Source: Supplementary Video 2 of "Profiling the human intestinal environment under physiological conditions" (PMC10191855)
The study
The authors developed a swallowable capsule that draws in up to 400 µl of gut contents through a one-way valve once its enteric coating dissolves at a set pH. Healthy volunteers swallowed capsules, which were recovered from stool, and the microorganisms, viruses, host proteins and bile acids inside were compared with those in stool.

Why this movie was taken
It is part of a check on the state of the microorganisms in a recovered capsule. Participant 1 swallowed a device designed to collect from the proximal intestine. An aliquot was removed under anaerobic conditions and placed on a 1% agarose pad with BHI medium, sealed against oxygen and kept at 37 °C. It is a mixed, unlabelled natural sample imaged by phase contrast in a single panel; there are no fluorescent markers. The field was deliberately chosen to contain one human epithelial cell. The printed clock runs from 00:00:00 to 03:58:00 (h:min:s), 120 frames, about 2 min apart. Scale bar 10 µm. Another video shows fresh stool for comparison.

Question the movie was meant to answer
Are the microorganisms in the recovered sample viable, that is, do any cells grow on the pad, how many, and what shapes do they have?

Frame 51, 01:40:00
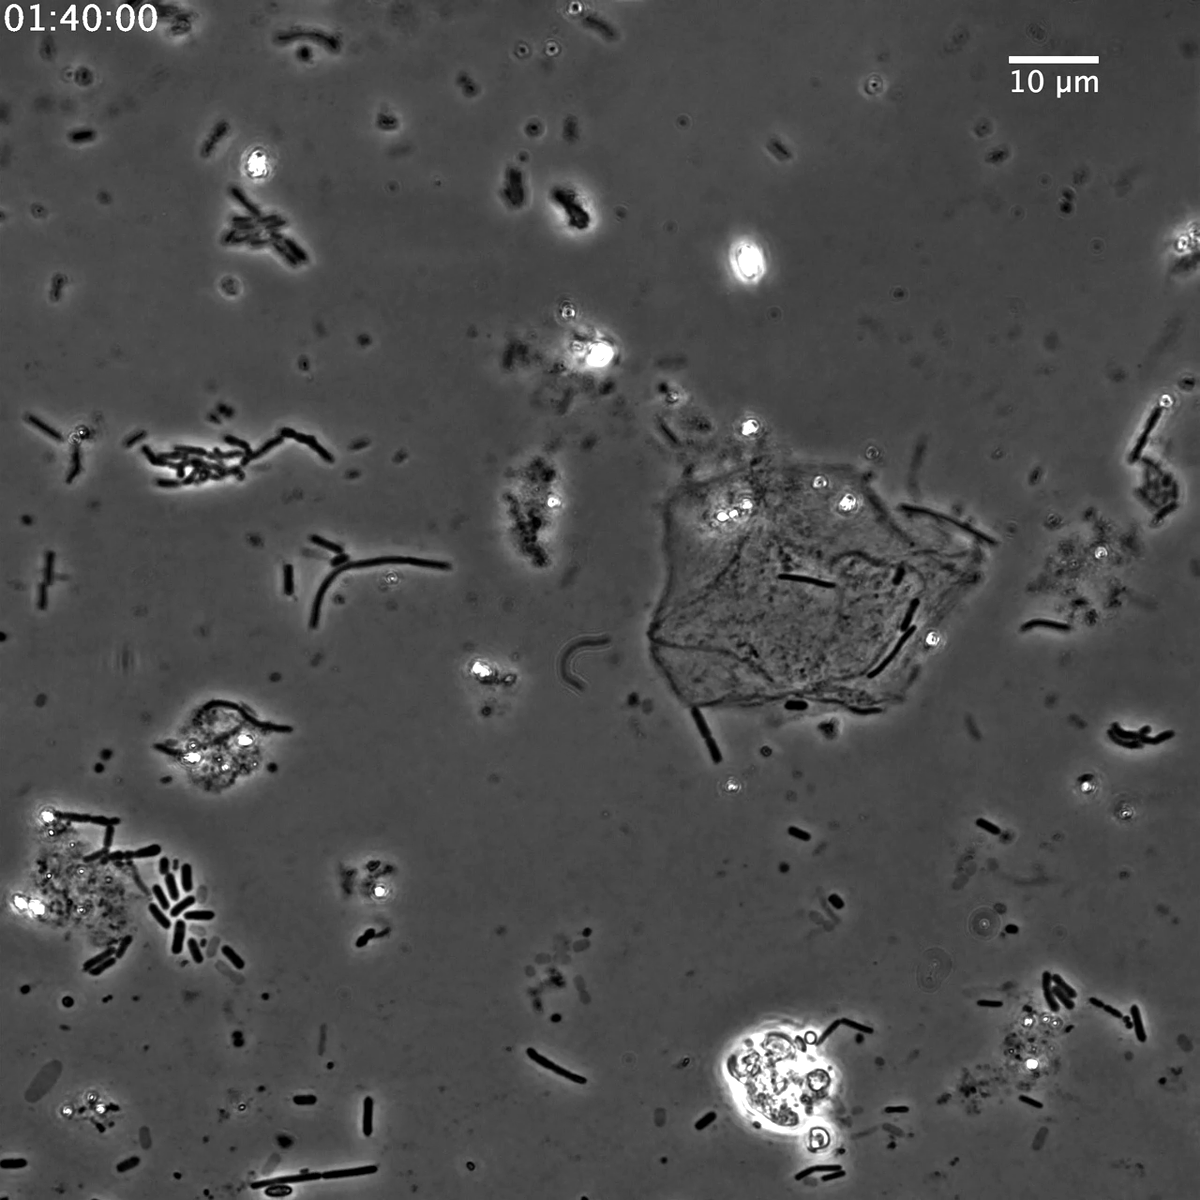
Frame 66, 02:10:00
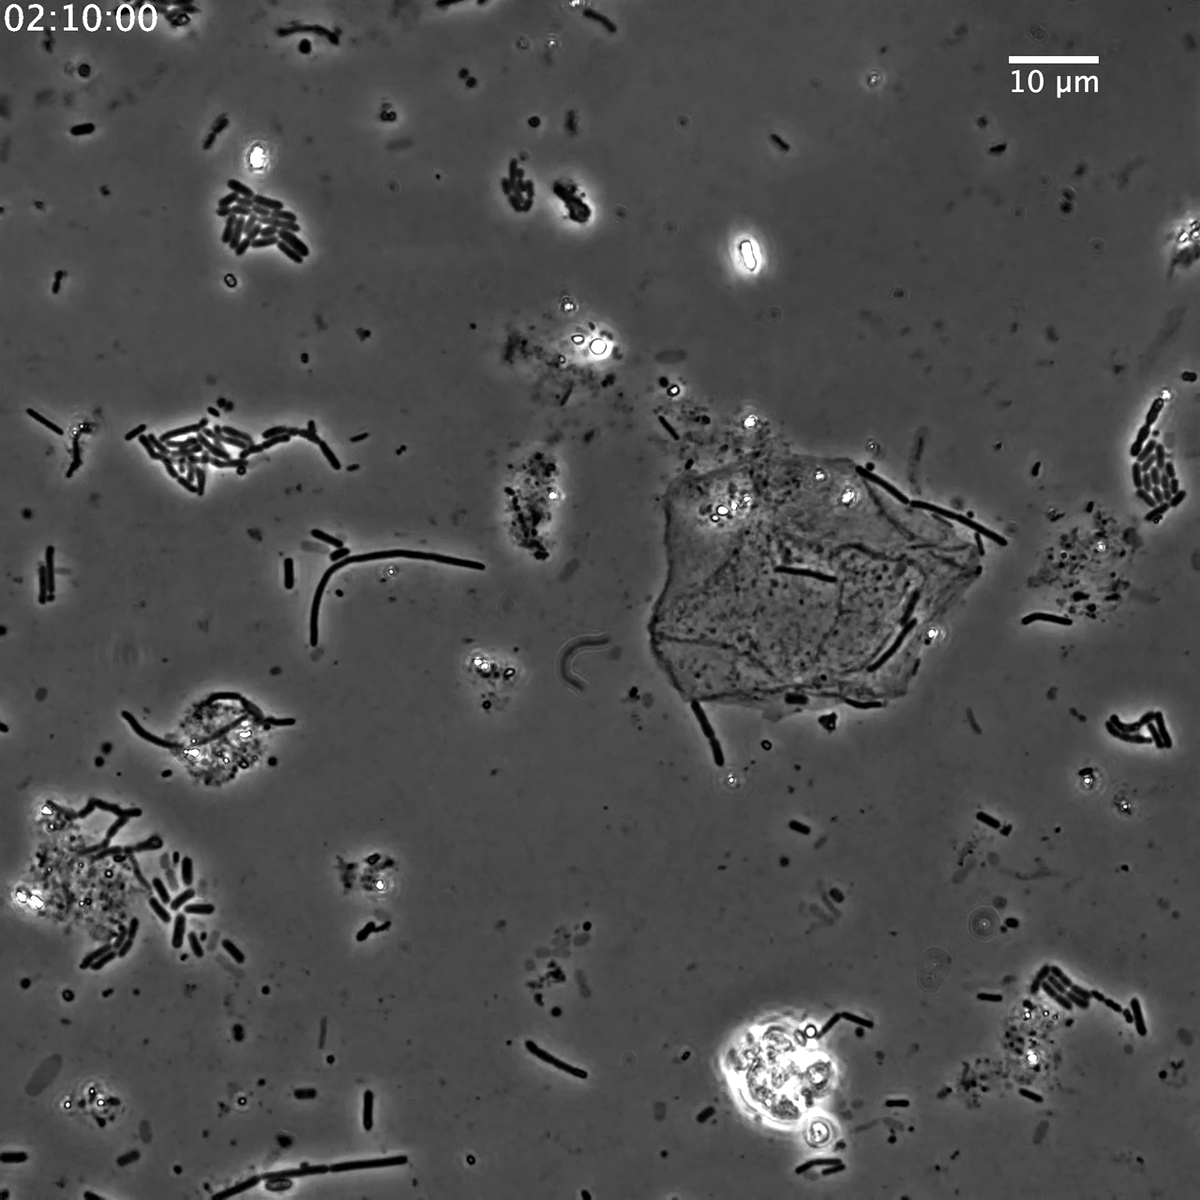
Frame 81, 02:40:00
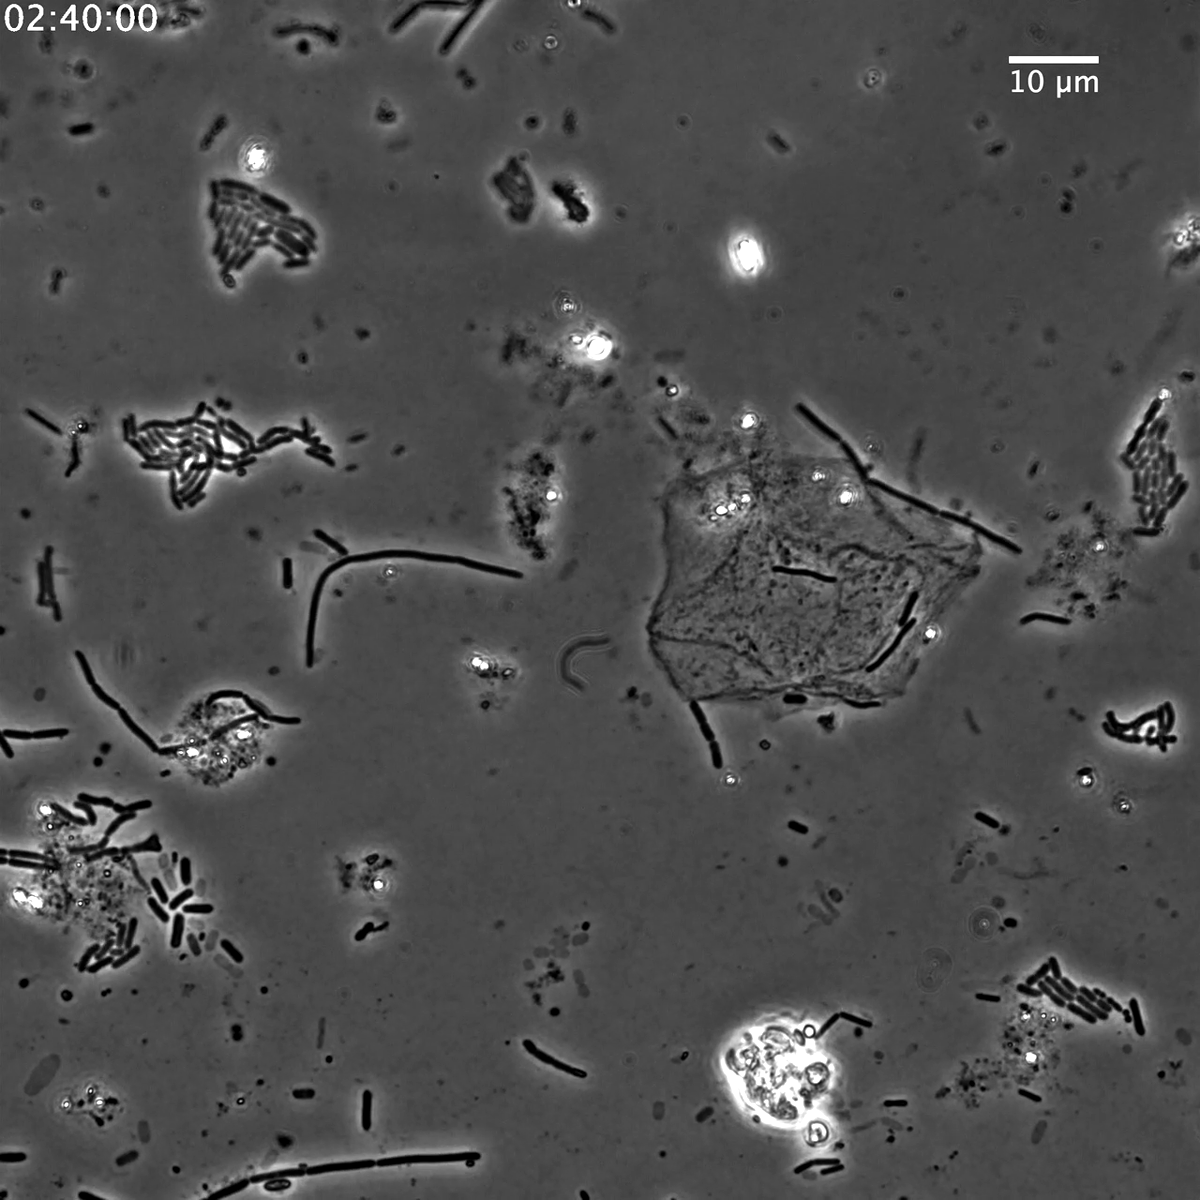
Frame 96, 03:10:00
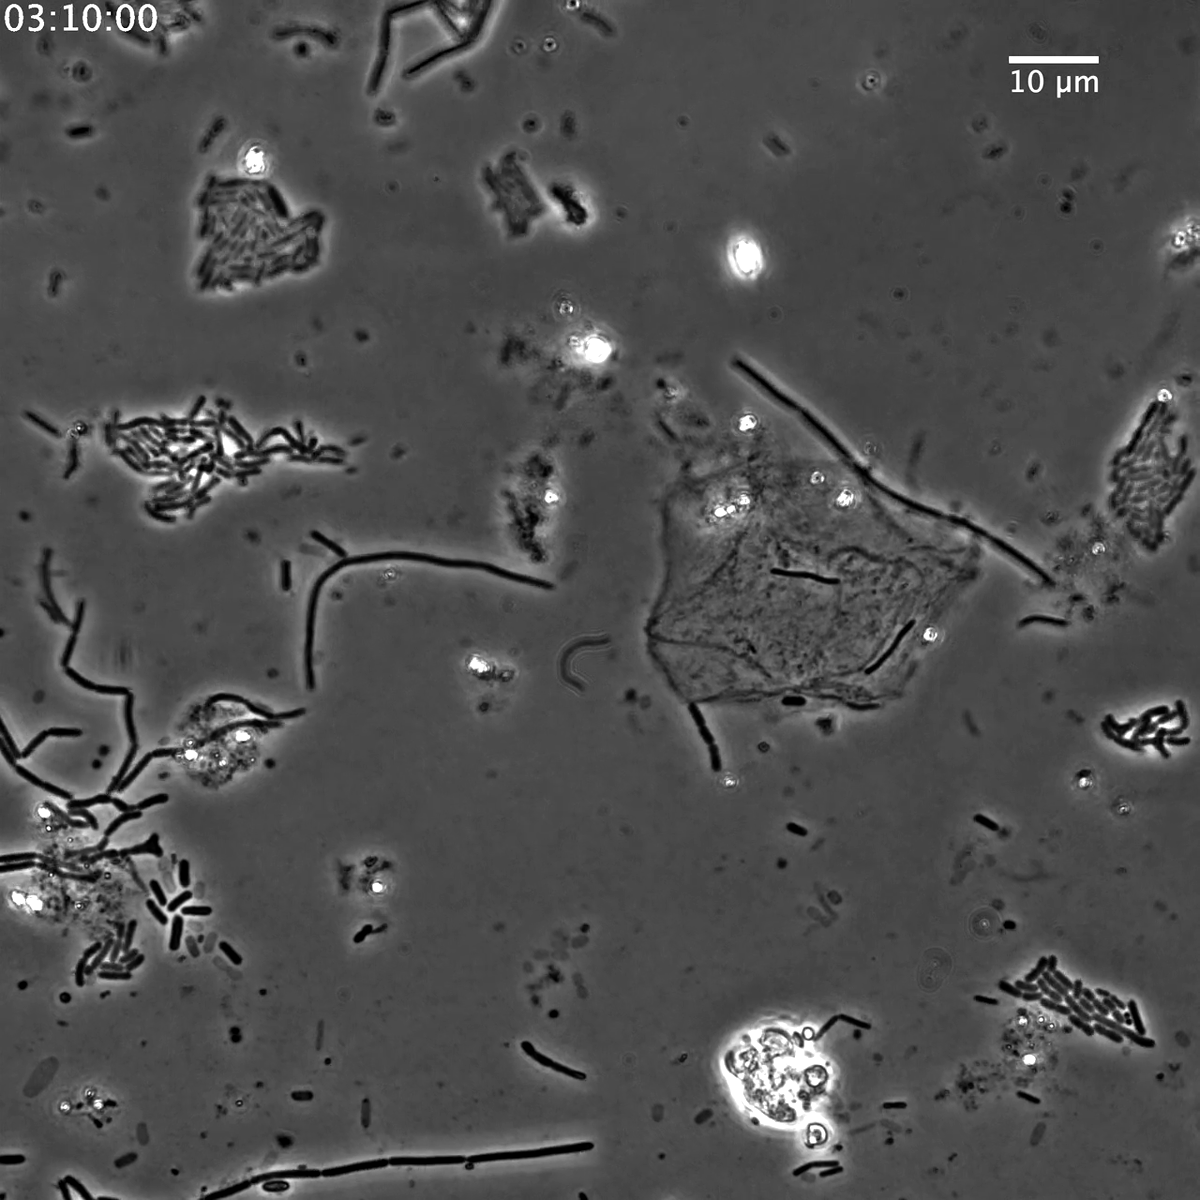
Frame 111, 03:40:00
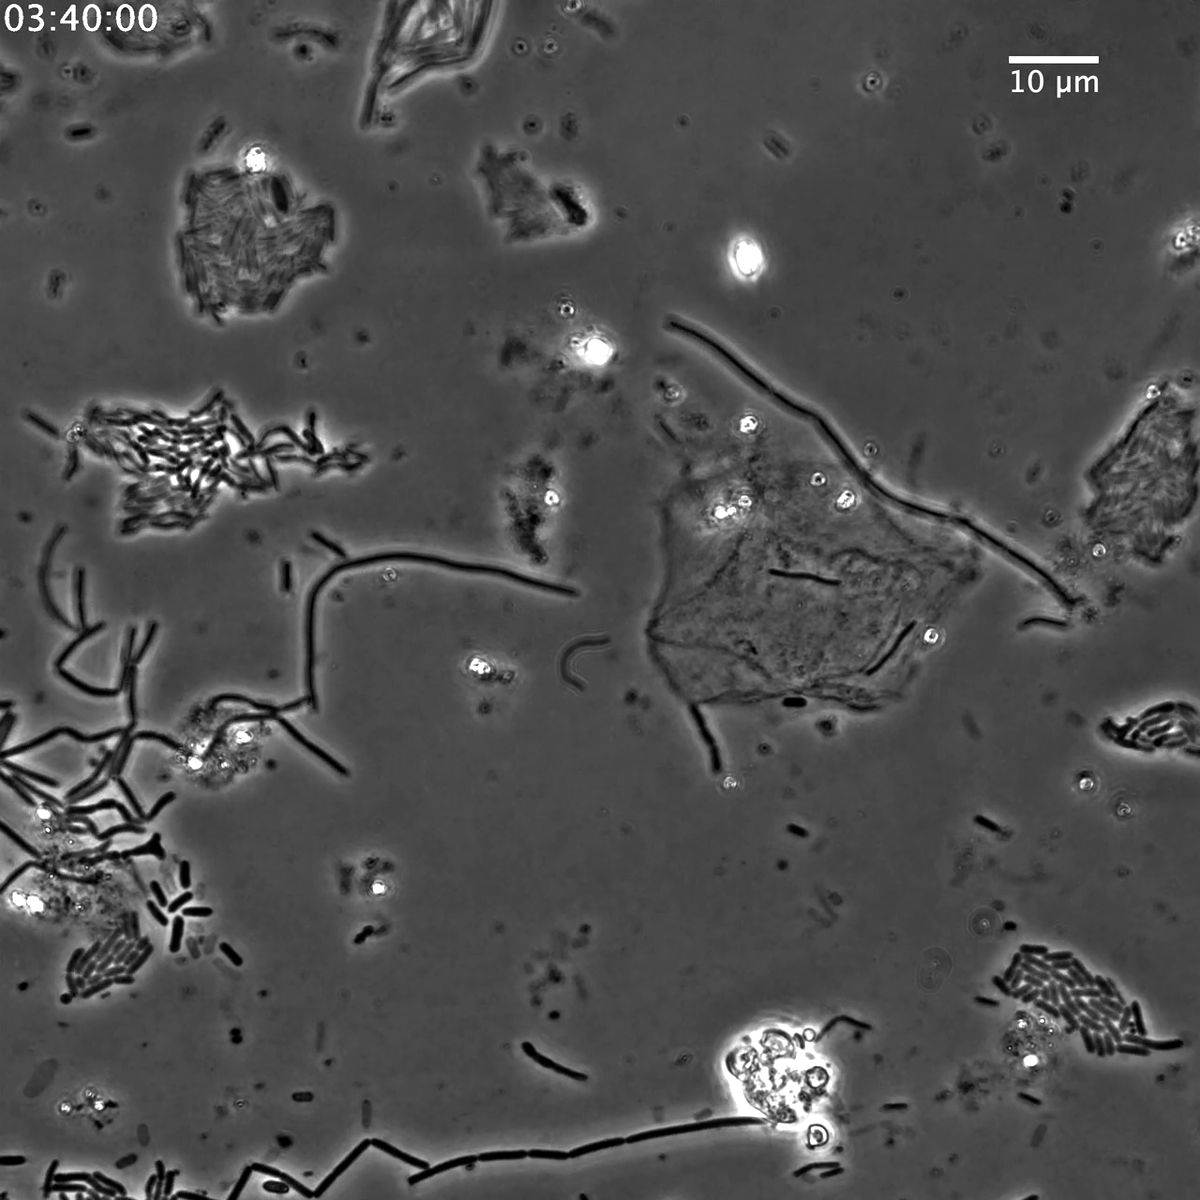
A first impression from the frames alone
A swollen rod end develops into a Y-shaped fork. Seen: the tip is club-like by 01:40, pale at its centre by 02:10, triangular by 02:40 and Y-shaped by about 02:54. The swelling comes before the fork, so the fork seems to arise during growth rather than by two rods meeting. Established: some gut Bifidobacterium species form bifid ends. Inference: this may be live formation of a branched pole in a cell taken directly from the gut, or a wall defect after stress. The crowded debris makes two splaying daughters a serious alternative.

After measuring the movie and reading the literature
One gut bacterium's tip swells, then forks
In one cell of a living sample from the human intestine, a rod-shaped bacterium nearly stops lengthening while its free end swells into a bulb, then a triangle, then a Y, with no second cell seen to join it and no split visible at this resolution.

One rod at the edge of debris grows a forked end. This is one cell of one followed, and one of four candidates in the movie. There is no wall label, septum label or species probe, so continuity at the molecular level, cause and identity are untested.

After registration I viewed the tip in all 120 frames. The rod's free end starts as an ordinary round pole about 1 um wide. It becomes club-shaped as it lengthens until about 106 min. From then to 178 min the distal part stays about 3.5-3.6 um long while the span of its end goes from 1.26 to 2.43 um, reaching 3.03 um by 226 min. The thickest point rises from 0.99 to 1.42 um by 146 min and then stays level, so the later gain is the corners of a triangle growing outward, not more swelling. Static rods nearby stay at 0.99-1.03 um.

Some measurements do not help this reading. My automatic notch depth gave up to 0.31 um before any fork could be seen, more than the final 0.22 um, so I dropped it. Projected area barely rises between 106 and 138 min and levels off after 210 min, and length regains 0.3 um late. A sister chain reaches 1.27 um in one frame, probably touching rods. The pale centre doubles in a single frame as the whole field refocuses and should not be read as a vacuole or septum.

Two cells remain the main rival. No line or gap is visible with darks stretched, the base stays broad, and no rod arrives until frame 116. Ordinary divisions elsewhere show their joints, but a thin lengthwise septum could still be missed. I put fork formation in a single cell at about 80%. Splitting of the growth machinery is inference. Stress, blocked forward growth and an inherited bifid habit are all open as causes.

The stool movie showed no clear equivalent in the groups examined. The paper already lists 'branching' among growing shapes, and Extended Data Fig. 4a shows a Y-ended rod and knobbed ends in another field, without sequence or taxon in the passages read. Y-shaped bifidobacteria are well known from fixed cultures (PMC5359755; PMC12692466). What is left is the order and timing in this one cell: slow, swell, fork. Classic branching papers were closed, so priority is not established.

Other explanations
1. Two daughters splaying from a hidden or lengthwise septum (about 12%): for, resolution limit, n = 1; against, no line or gap with stretched darks, broad common base of 1.4 um to the end. Two dividing-rod cases in the same movie show joints and gaps, but those are ordinary cross-divisions, so they do not prove that a lengthwise septum would be seen. 2. A second rod sliding in or beneath (about 5%): for, debris and rods near the tip; against, the neighbouring short rod loses contrast in place at frames 55-64 and does not move in, and span rises smoothly. 3. Focus, drift or threshold artefact (about 3%): explains much of the pale centre and the failed notch measure; the Y itself stays after focus returns near frame 74. 
These concern whether a cell forks. Separate, compatible questions about cause: stress or wall defect, or blocked forward growth because the tip lies close to neighbouring rods when it stalls, versus an inherited bifid habit. None is tested. Identity rival: another branching or irregular rod (about 50%).

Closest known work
Nearest opened: PMC5359755 (passages), bifid shape intrinsic to B. adolescentis by scanning EM, mechanism stated unknown; same Y form, but fixed pure cultures. PMC12692466 (passages): B. breve as rods and Y shapes, fewer Ys on soybean peptides, cites branching under unfavourable growth; fixed cells. PMC10191855 (source; passages and Extended Data Fig. 4): 'branching' end state in the same sample type. PMC3989709 opened by keyword: general mention of branched mycelium only. Search openings only, not opened: PMC7205459, PMC4285798, PMC6644302 (tip growth in other Actinomycetota). Classic branching papers PMC251364 and PMC385940 were not in the open collection. What is left as new: the order and timing of fork formation in one unlabelled, unidentified cell, with priority not established.

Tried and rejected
Notch depth was dropped as evidence: false values up to 0.31 um before any fork. First automatic masks failed or merged with debris in many frames and were replaced by a fixed cut. Three other candidate forks in the main movie failed: right end of the upper-left chain and left-edge rods are rods dividing and sliding, and a pair at the top edge is two rods. A whole-frame search for thick objects returned mostly clumps and debris and was not decisive. In stool, V shapes look like post-division bends. The reader's pale centre was rejected as evidence of a vacuole or septum.

